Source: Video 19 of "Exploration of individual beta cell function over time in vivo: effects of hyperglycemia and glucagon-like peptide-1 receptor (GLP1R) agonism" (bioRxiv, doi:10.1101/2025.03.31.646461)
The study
The authors graft mouse pancreatic islets into the anterior chamber of the eye of host mice and image calcium in individual beta cells under anaesthesia, in healthy hosts and in diabetes models, with or without a GLP1R agonist.

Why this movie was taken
It extends single-plane recordings to three dimensions. The donor islet (Ins1Cre:GCaMP6f) sits in a wild-type mouse fed a high-fat-high-sucrose diet; the frames do not print the diet. Green is GCaMP6f in beta cells, brighter when calcium rises. Magenta is presumably PA-mCherry, delivered by adenovirus and used as a landmark label in a subset of cells. Left: after intraperitoneal vehicle (PBS). Right: the same islet recorded afterwards, following Exendin-4 injection (1 nmol/kg), on day 8 of the imaging series. Each panel is a 3D rendering; planes were 10-15 µm apart, one volume about every 2 s. Box axes are in µm, up to about 400. The two recordings were made in sequence, not simultaneously.

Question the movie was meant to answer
How does beta cell calcium activity behave in space and time across the whole islet after vehicle and after Exendin-4?

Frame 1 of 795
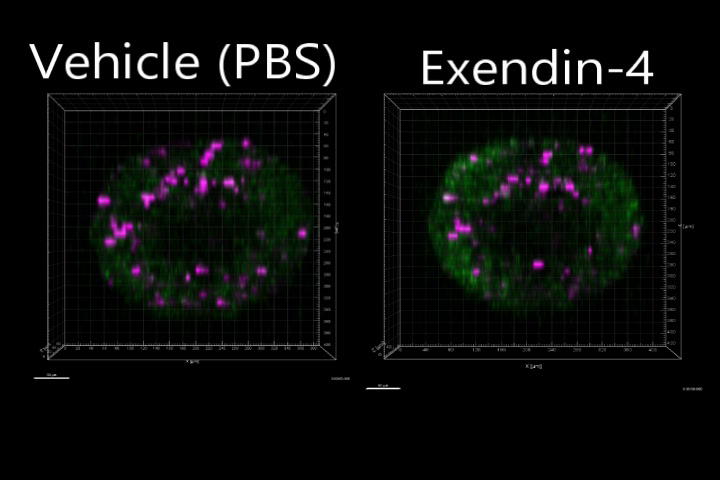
This is a mouse islet, vascularised inside a host's eye, whose beta cells work as an electrically coupled population. Known physiology is that glucose metabolism raises ATP, closes KATP channels and depolarises the membrane, so calcium enters through voltage-gated channels and triggers insulin release. Connexin-36 gap junctions pass depolarisation between neighbours, so calcium can rise in waves or islet-wide pulses. Exendin-4 activates GLP1R, raising cAMP; through PKA and Epac this amplifies calcium entry and exocytosis when glucose is permissive. The experiment asks whether that changes how often, how strongly and how coherently the cells fire in a host on a high-fat, high-sugar diet.

At this instant both recordings catch the beta cells at low calcium, with dim, patchy GCaMP6f around the islet and no region in a strong, shared rise. The Exendin-4 islet has somewhat brighter signal along one flank, perhaps modestly raised calcium or part of a passing wave, but one time point from a separate recording cannot establish a drug effect. The dark core need not be silent or lack beta cells, since light is probably lost in deep tissue. The scattered, presumably PA-mCherry-labelled cells form similar patterns in both, consistent with the same islet; they mark position, not activity.

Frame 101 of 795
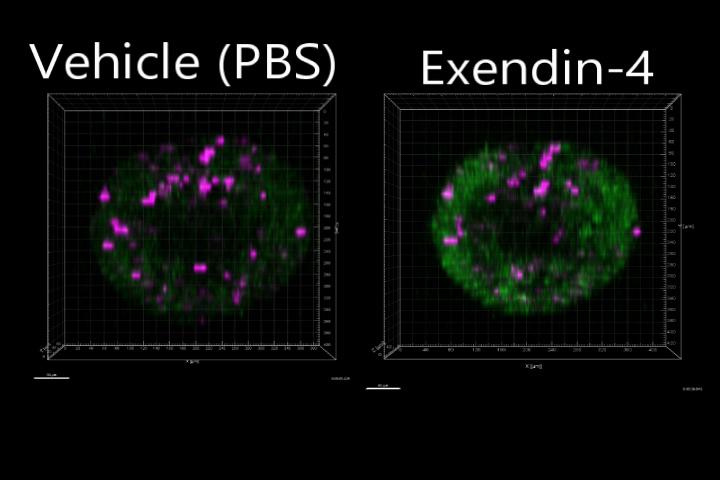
After Exendin-4, the beta cells fire in repeated, regionally organised calcium pulses, while under vehicle the same islet stays near its low baseline, with only one faint rise on the flank opposite the one lit at the start. By the printed clocks this stretch lasts about 66 s under vehicle but only 39 s after Exendin-4, so the two sides do not run at the same speed. The first flank peaks, then the upper rim and second flank follow about 5 s later and outlast it, as expected of a wave crossing the islet. After a quiet phase the sequence repeats: the first flank and lower edge rise, then the second flank joins and falls last. Calcium falls again and now climbs around much of the rim.

The repeated order makes chance timing less likely. Such spread probably reflects gap-junction-coupled depolarisation, with cAMP signalling making cells more excitable; coupling and cAMP are not measured here. Landmark cells shift in the latest volume, so tissue motion may alter local brightness, and differing glucose or anaesthesia between recordings could also contribute.

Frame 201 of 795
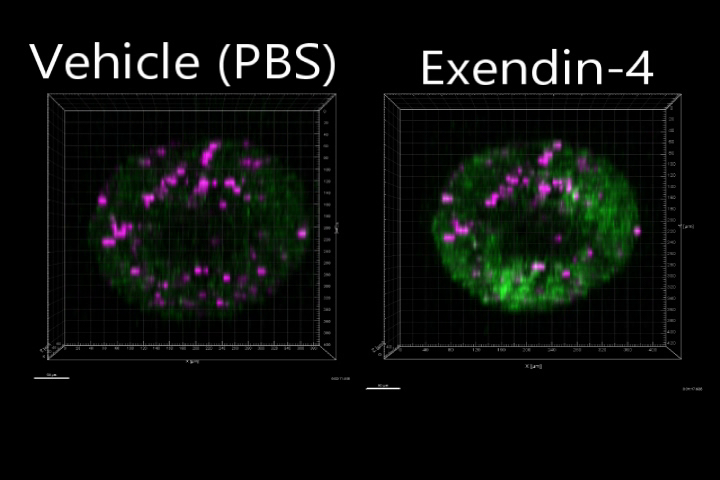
After Exendin-4, the beta cells keep firing, but the leading region changes. As the broad rise fades, calcium drops on the first flank and lasts longest on the second, until the rim is nearly quiet. A lower-edge group then lights up first, the first flank follows, and the second flank joins about 5 s after the start. Both flanks fall while the lower-edge group stays lit several seconds longer; it then dims, and the lower edge, both flanks and much of the rim rise again now.

The lower-edge cells thus both start this pulse and outlast it, consistent with locally higher excitability or slow repolarisation, and probably recruit their neighbours through coupling. Because neighbouring regions dim while this group stays bright, a uniform brightness shift cannot explain the pattern, though motion may still contribute.

Under vehicle, the second flank has begun to pulse. It brightens weakly, falls to baseline, then about 34 s later fires more strongly, with a faint rise along the lower edge and lower first flank as it fades. The islet therefore already has a region able to cycle, but one that recruits little of the rim.

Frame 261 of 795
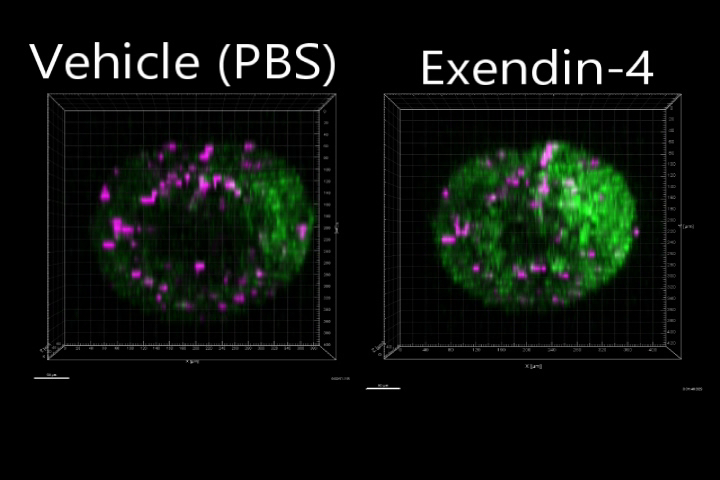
Under vehicle, the islet now shows that it can pass activity from one region to another. Beta cells along the second flank raise calcium more strongly than before; as they fade, the lower edge and then the lower first flank brighten, about 8 s behind, before the rim returns to baseline. The second flank is now firing again. Its pulses recur about every 34 s and have grown from one to the next, so this region behaves as a regular oscillator that is gaining strength or recruiting more cells. One lower-edge cell flashes brightly in the first-flank phase.

After Exendin-4, the second flank climbs and stays high for about 20 s, drawing in the adjoining upper rim. The lower edge and lower first flank are also active for much of this time, then fade before it. The shared site suggests this flank is intrinsically more excitable or better coupled, with cAMP signalling probably prolonging its activity. Local differences in blood supply or light access could also favour it. Landmark cells shift in both recordings, so motion may alter apparent strength.

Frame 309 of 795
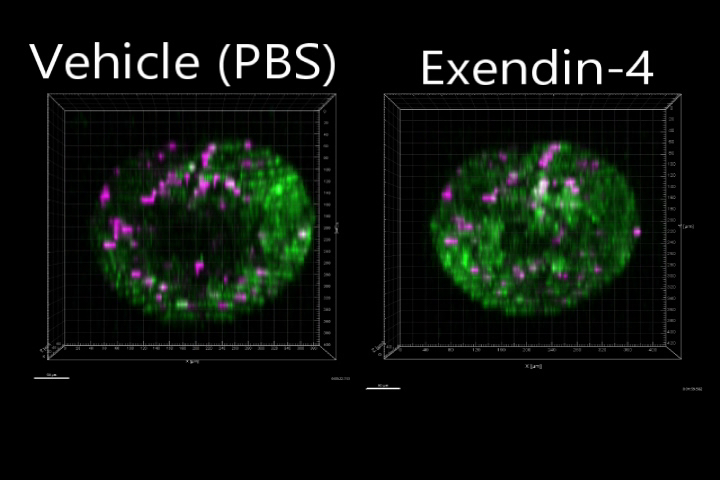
Under vehicle, beta cell activity again travels around much of the rim, and more strongly than before. As the second flank passes its peak, calcium rises along the lower edge, then on the first flank while the second dims, and then falls almost everywhere. The second flank soon fires again, and the lower edge and upper rim are now joining in. The first flank follows by about 5-8 s, as in the previous cycle. The ordered handover fits electrical spread through gap junctions, with the second flank probably leading, though a phase lag between independently oscillating regions could look similar.

After Exendin-4, calcium also shifts from the second flank to the lower edge and first flank. Here, though, no comparable near-silent phase appears: moderate activity spreads widely, including around the inner margin, before the first flank strengthens again. Raised cAMP probably makes regions re-fire sooner or stay active longer, so their pulses overlap. Differing glucose between recordings could contribute, and tissue motion still affects local brightness.

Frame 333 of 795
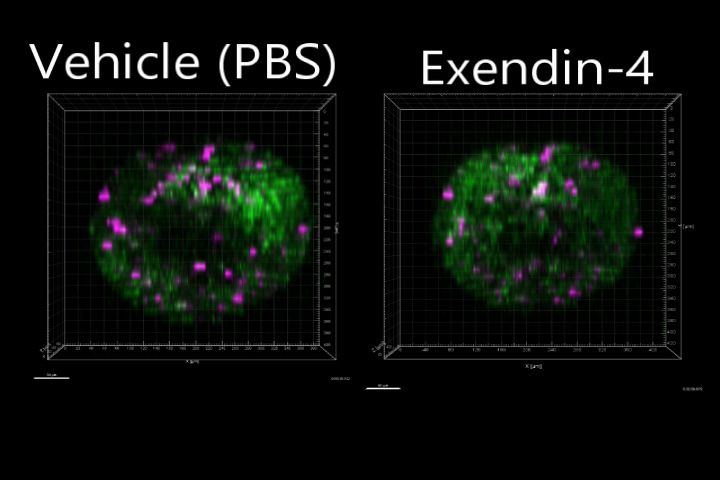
Under vehicle, the islet repeats its regional sequence: calcium passes from the second flank to the lower edge, then to the first flank as the second dims. The second flank falls only partway before it fires again, now together with the adjoining upper inner rim, so there is no shared quiet phase between these pulses. A repeated order makes chance timing between regions less likely and favours the second flank as a usual leader, probably spreading depolarisation through gap junctions; stable phase-lagged oscillators remain possible.

After Exendin-4, the first-flank pulse fades and most beta cells fall to low calcium, while a small inner group near the upper rim stays lit longer. The next rise starts along the upper rim and reaches the upper first flank, leaving the lower edge dim. Thus this islet does have quiet phases, correcting my suggestion that overlapping pulses prevent them. The changed starting region may mean that raised cAMP lets more sites initiate pulses. Landmarks shift in the last volume, but the rise began before that.

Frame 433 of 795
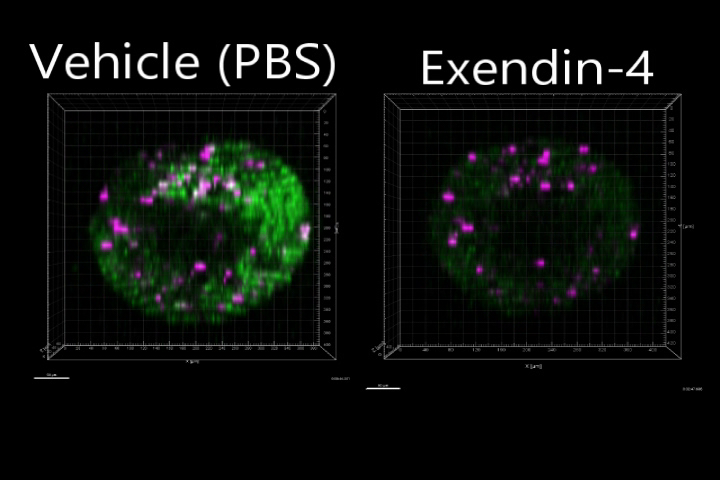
The two recordings now swap roles. After Exendin-4, the upper-rim rise recruits nearly the whole islet, including weak activity along the lower edge that was dim last time, and is strongest on the first flank. Calcium then falls on the second flank and lower edge, lasts longest in a group at the inner upper edge of the first flank, and gives way to faint residual activity and the deepest quiet seen so far. Many landmark cells stay visible while GCaMP6f dims, so light loss alone is an unlikely cause, though fewer are sampled late on and a shift in depth may exaggerate the quiet. A broad pulse probably leaves many cells repolarised together, perhaps through calcium-activated potassium channels and slow metabolic recovery; falling glucose could also contribute.

Under vehicle, the second flank keeps a steady beat, firing about every 29 s and handing over each time to the lower edge and first flank. In the second cycle the first flank stays active much longer, until the second flank is about to fire again, so the two regions need not share one clock. The recurrence supports a stable second-flank oscillator and shows that pulse frequency does not consistently favour Exendin-4.

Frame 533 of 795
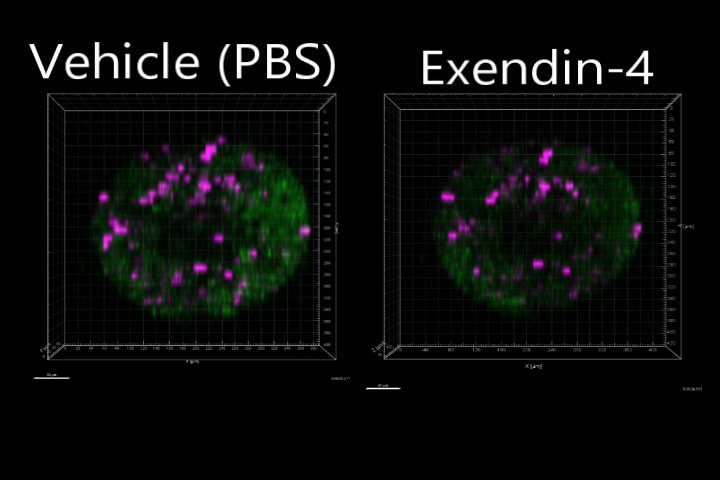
Under vehicle, the second flank keeps its beat while the first flank drifts out of step with it. The second flank falls, and the first flank and lower edge now rise about 18 s after it rather than the earlier 5-8 s, so they are still active when the second flank fires again. The next first-flank turn is weaker and briefer, and the sequence ends with calcium falling across the islet. A fixed conduction delay cannot explain this changing lag; the flanks more likely behave as separate, weakly coupled oscillators. One lower-edge cell brightens with the first-flank phase both times and dims between, suggesting it belongs to that region's coupled group. The upper inner rim rejoins only weakly.

After Exendin-4, beta cells stay mostly quiet after faint, brief rises on each flank. A modest pulse then starts on the second flank, is joined by the lower first flank and lower edge, and fades last on the second flank, returning the islet to near quiet. This resembles the earlier vehicle order, suggesting a shared regional organisation. It weakens my idea that cAMP makes regions re-fire sooner; lower glucose during this recording could also explain the weak pulses, but it is not shown.

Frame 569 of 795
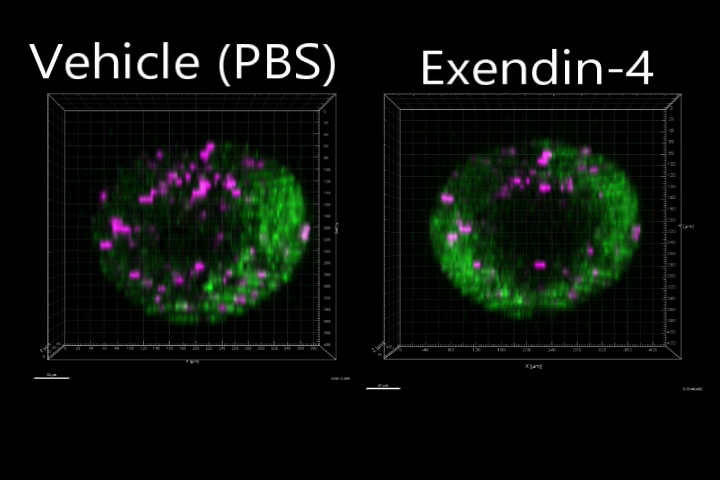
After Exendin-4, the quiet islet recruits most of its beta cells into a strong pulse that starts on the opposite side from the usual vehicle leader. Calcium creeps up on the lower first flank, extends along the lower edge, then climbs on the second flank and its upper rim. Both flanks end high together, while the upper first flank stays dim. The first flank also led the first two pulses of this recording by about 5 s, so this order is a return to an earlier pattern; with the upper-rim and second-flank starts seen since, it supports several possible initiation sites, probably linked by gap junctions. Raised cAMP may help sustain the overlap. Tissue motion distorts one intermediate volume, but the rise begins before it and persists after it. The strong rebound also corrects my suggestion that falling glucose might explain the weak pulses: a sustained decline now looks less likely.

Under vehicle, the second flank dims, then rises quickly with the adjoining lower edge, without a first-flank turn between. Handover is therefore not obligatory, and the second flank can probably re-fire independently.

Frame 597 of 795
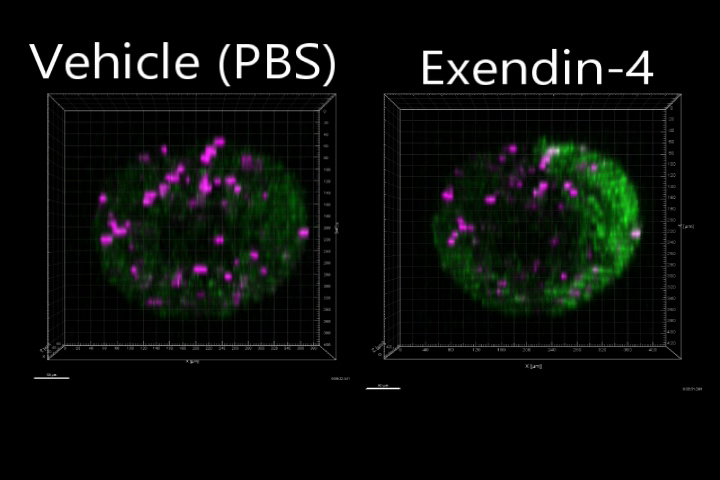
After Exendin-4, the islet moves from shared activity to regional activity. Nearly the whole rim is engaged at first, with the upper first flank joining only briefly and weakly. Calcium then falls on the first flank, and later along the lower edge, while the second flank and adjoining upper rim stay active and brighten further. Overlap between the flanks therefore ends by one side repolarising early, not by a common shutdown. This region-specific duration probably reflects differences in excitability or metabolism that gap junctions cannot fully even out; cAMP may prolong firing there, but the vehicle islet favours the same flank.

Under vehicle, the second flank and lower edge peak together, then decline to near baseline without recruiting the first flank, supporting the view that handover is optional. A small inner lower-edge group outlasts the flank, then fades too. Landmark cells remain bright throughout, so light loss is unlikely to explain this quiet phase.

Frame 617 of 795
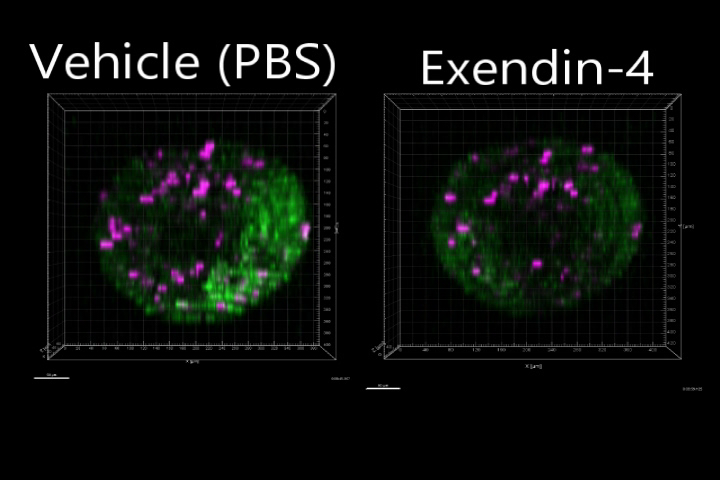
Under vehicle, a small group of beta cells at the inner lower edge appears to start the next regional pulse. Calcium rises there while the second flank is still dim, spreads along the lower edge and the flank's inner margin, then engages the whole flank. The first flank and upper rim stay low. This corrects my view of the second flank as the usual leader: here it follows. The group lies about where cells outlasted the last pulse, so they may be more excitable or recover sooner, and probably depolarise the flank through gap junctions. An earlier start in planes between those sampled cannot be excluded.

After Exendin-4, the second flank's prolonged activity ends gradually, with the upper rim and lower edge dropping first and the outer mid-flank last. This staggered decline suggests cells repolarise at different times despite coupling. The lower first flank brightens only slightly and briefly as this happens, too weak to call a clear handover, and tissue motion may contribute.

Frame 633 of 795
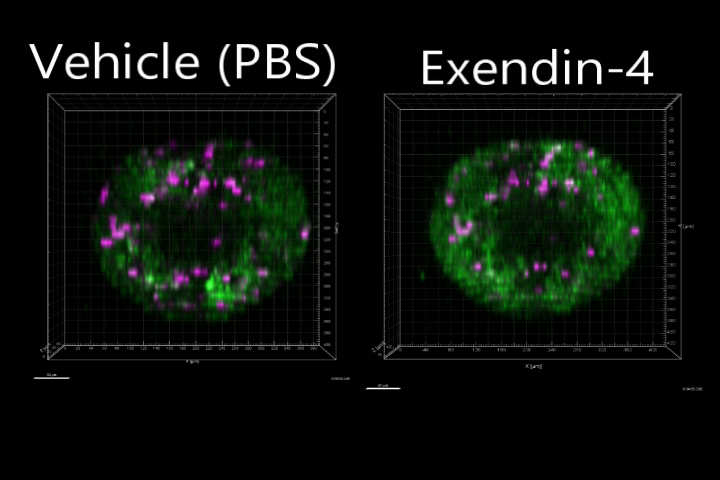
After Exendin-4, the islet repeats the recruitment order of its last strong pulse. Beta cells on the lower first flank raise calcium while the second flank is dim, then the lower edge and upper first flank follow, and finally the second flank and upper rim climb until nearly the whole rim is active. The lower first flank therefore looks like a recurring start site, probably spreading depolarisation through gap junctions. The slight brightening I called too weak for a handover was probably the foot of this pulse. Tissue motion shifts the landmark cells, but the rise persists across successive volumes.

Under vehicle, the second flank repolarises while the inner lower-edge group stays lit longest. That group led this pulse and now outlasts it, consistent with locally higher excitability or slower repolarisation. In the latest volume the upper first flank and adjoining inner rim brighten modestly, with patchy activity along the lower first flank, just as the landmark cells shift slightly. A brief change in sampled depth could therefore reveal already active cells, so this cannot yet be called a handover.

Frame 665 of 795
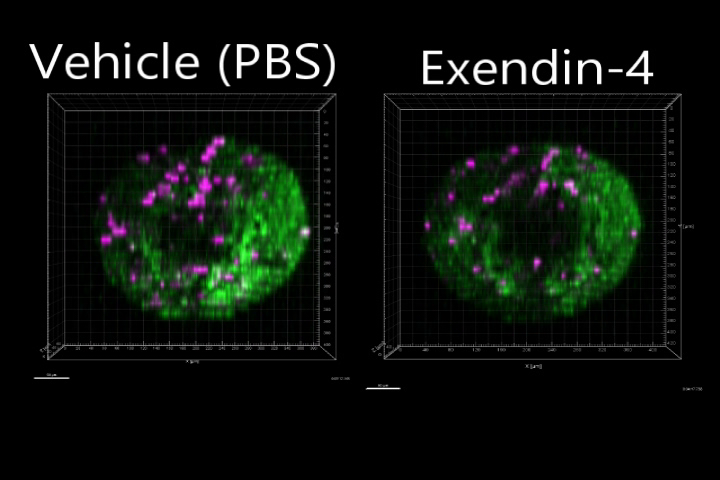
Under vehicle, the inner lower-edge beta cells again start a pulse that recruits the second flank. The modest first-flank brightening is gone within one volume, about 2.6 s, too brief to resemble the other regional pulses and probably due to a small tissue shift. It leaves the lower-edge group lit in an otherwise quiet islet for about 10 s. Calcium then strengthens there, spreads along the lower edge and the flank's inner margin, and finally fills the flank out to its surface. This repeated order strengthens the case for a local initiation site. Because the group stays lit between pulses, its cells may not fully repolarise and could keep feeding depolarising current into neighbours through gap junctions until the flank recovers enough to fire. The lower first flank now begins to brighten weakly, so a handover may be starting.

After Exendin-4, nearly the whole rim sustains high calcium together, then the first flank and lower edge fall while the second flank outlasts them. This repeats the earlier one-sided ending: the islet starts strong pulses on one side and ends them on the other. Motion shifts the landmarks, but the decline persists across later volumes.

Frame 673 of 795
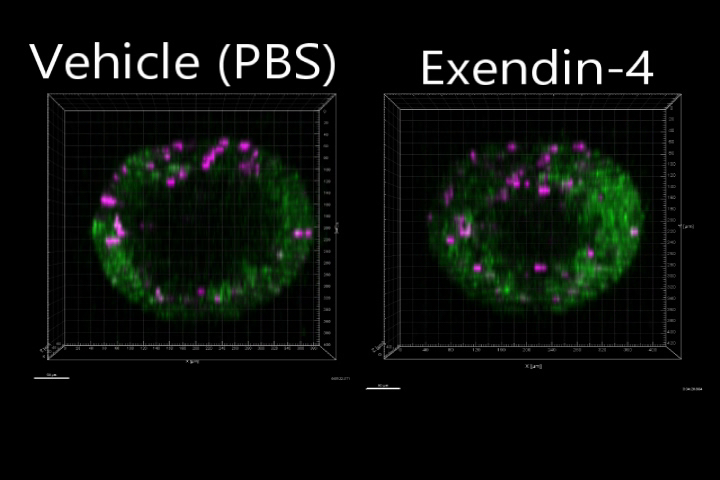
Under vehicle, the regional pulse is starting to end, but a tissue shift hides what follows. While the landmark cells still hold their pattern, calcium eases in the lower-edge beta cells and across the outer second flank, leaving the flank's inner margin brightest. The lower-edge group falls only partway and remains far above baseline, so its cells are not yet seen to repolarise. The upper inner rim and lower first flank brighten at the same time.

The islet then appears as a thinner ring, and many inner landmark cells vanish with the inner GCaMP6f signal. The islet has probably moved relative to the sampled planes, so this loss cannot be read as cells falling silent. The lower first flank is now brighter and the second flank dim, as a handover would look, but different cells may be in view.

After Exendin-4, the second flank keeps outlasting the dim first flank, with modest dips and recoveries alongside landmark shifts. Its cells probably remain depolarised through locally higher excitability, perhaps supported by cAMP.

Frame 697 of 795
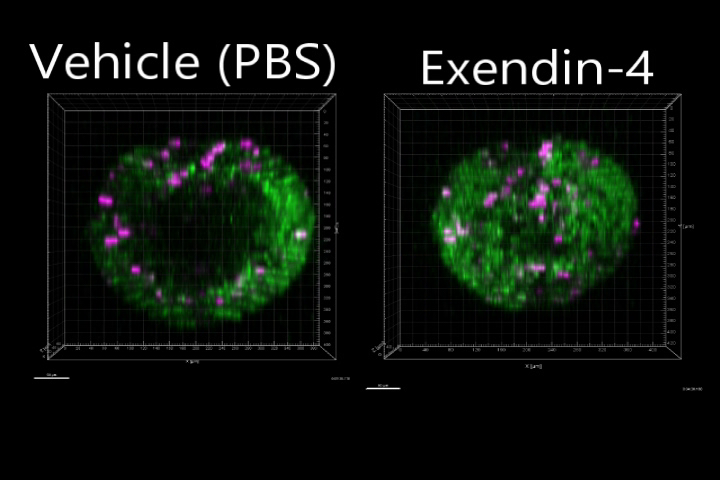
Under vehicle, activity crosses the islet again, but in a partly different set of cells. The landmark pattern that appeared with the tissue shift persists and many inner cells stay missing, so the inner lower-edge group that started the last two pulses is probably no longer sampled. In the cells now in view, calcium moves from the lower first flank to its upper part and the adjoining inner rim, then fades there. The lower edge beside the second flank brightens next, the lower first flank re-lights briefly, and the second flank then fills over a few seconds. The lower edge still precedes this flank, consistent with spread through gap junctions, but whether the same cells start it cannot be told. Because the pattern holds across successive volumes, the movement of activity within this view is probably real.

After Exendin-4, the first flank rises from its lower inner margin before the second flank has repolarised, so calcium shifts between sides without a shared quiet phase. The second flank dims while the first stays active; the upper inner rim then brightens, and both flanks end high. The flanks thus behave as loosely coupled regions, with cAMP possibly shortening recovery. Landmarks crowd inward as signal fills the core, so changed sampling probably exaggerates this final recruitment.

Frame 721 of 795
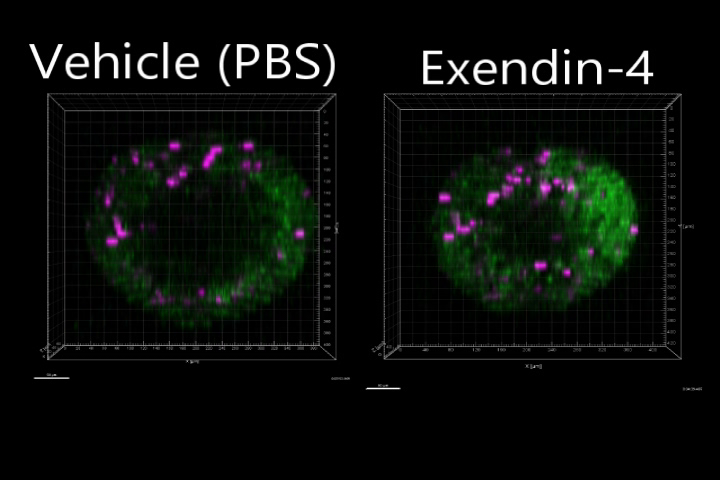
After Exendin-4, the islet again ends a shared pulse one side at a time. Beta cells on both flanks and the lower edge are active together, then calcium falls across the first flank and lower edge while the second flank stays high. The landmark cells return to nearly the same arrangement before and after this drop, so the first flank has probably truly repolarised. The core signal vanishes while both flanks are still active, which supports changed sampling there but real recruitment of the flanks. This recurring asymmetry suggests that second-flank cells sustain depolarisation longer, perhaps through local metabolism or excitability, with cAMP prolonging it.

Under vehicle, the second flank peaks and repolarises within the same stretch of movie, which is about 16 s of its own recording. The adjoining lower edge, already lit when the flank fired, stays active throughout and fades with it or just after; the first flank never joins. The lower edge thus leads the flank by a few seconds but recovers at about the same time, so its role in initiation does not give it a longer pulse in the planes now in view.

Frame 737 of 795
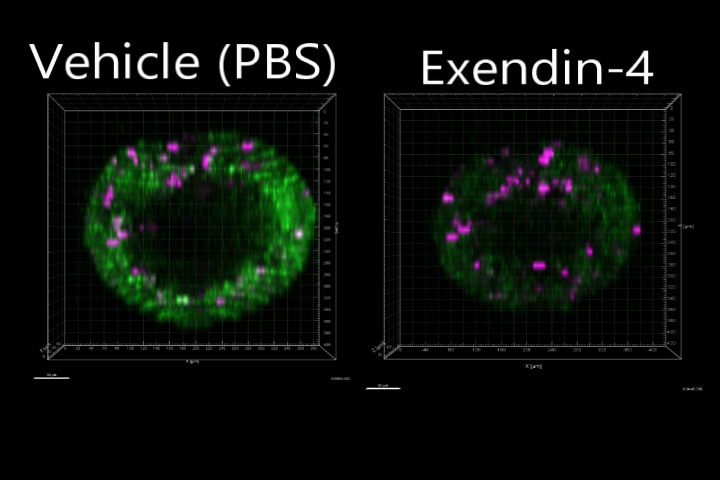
Under vehicle, the islet now recruits nearly its whole visible rim, starting from the opposite side to its recent second-flank pulses. With the islet near baseline, beta cells on the lower first flank raise calcium first. The upper first flank with its inner rim and the lower edge follow, and the second flank climbs last, roughly 5-8 s behind, ending brightest while the first is still active. Landmark cells largely hold their pattern, so the recruitment is probably real. Depolarisation probably spreads through gap junctions from the first flank, although regions oscillating with a phase lag could look similar. This is the order I had linked to Exendin-4, so neither that start side nor simultaneous activity on both flanks is specific to the drug. Because the sampled planes changed earlier in this recording, I cannot say whether the islet switched its start site or whether this site was simply out of view before.

After Exendin-4, the second flank's prolonged activity ends: calcium falls sharply there, lingers faintly, then fades into islet-wide quiet. Landmarks shift at the initial drop, but the low signal persists once they return, consistent with true repolarisation.

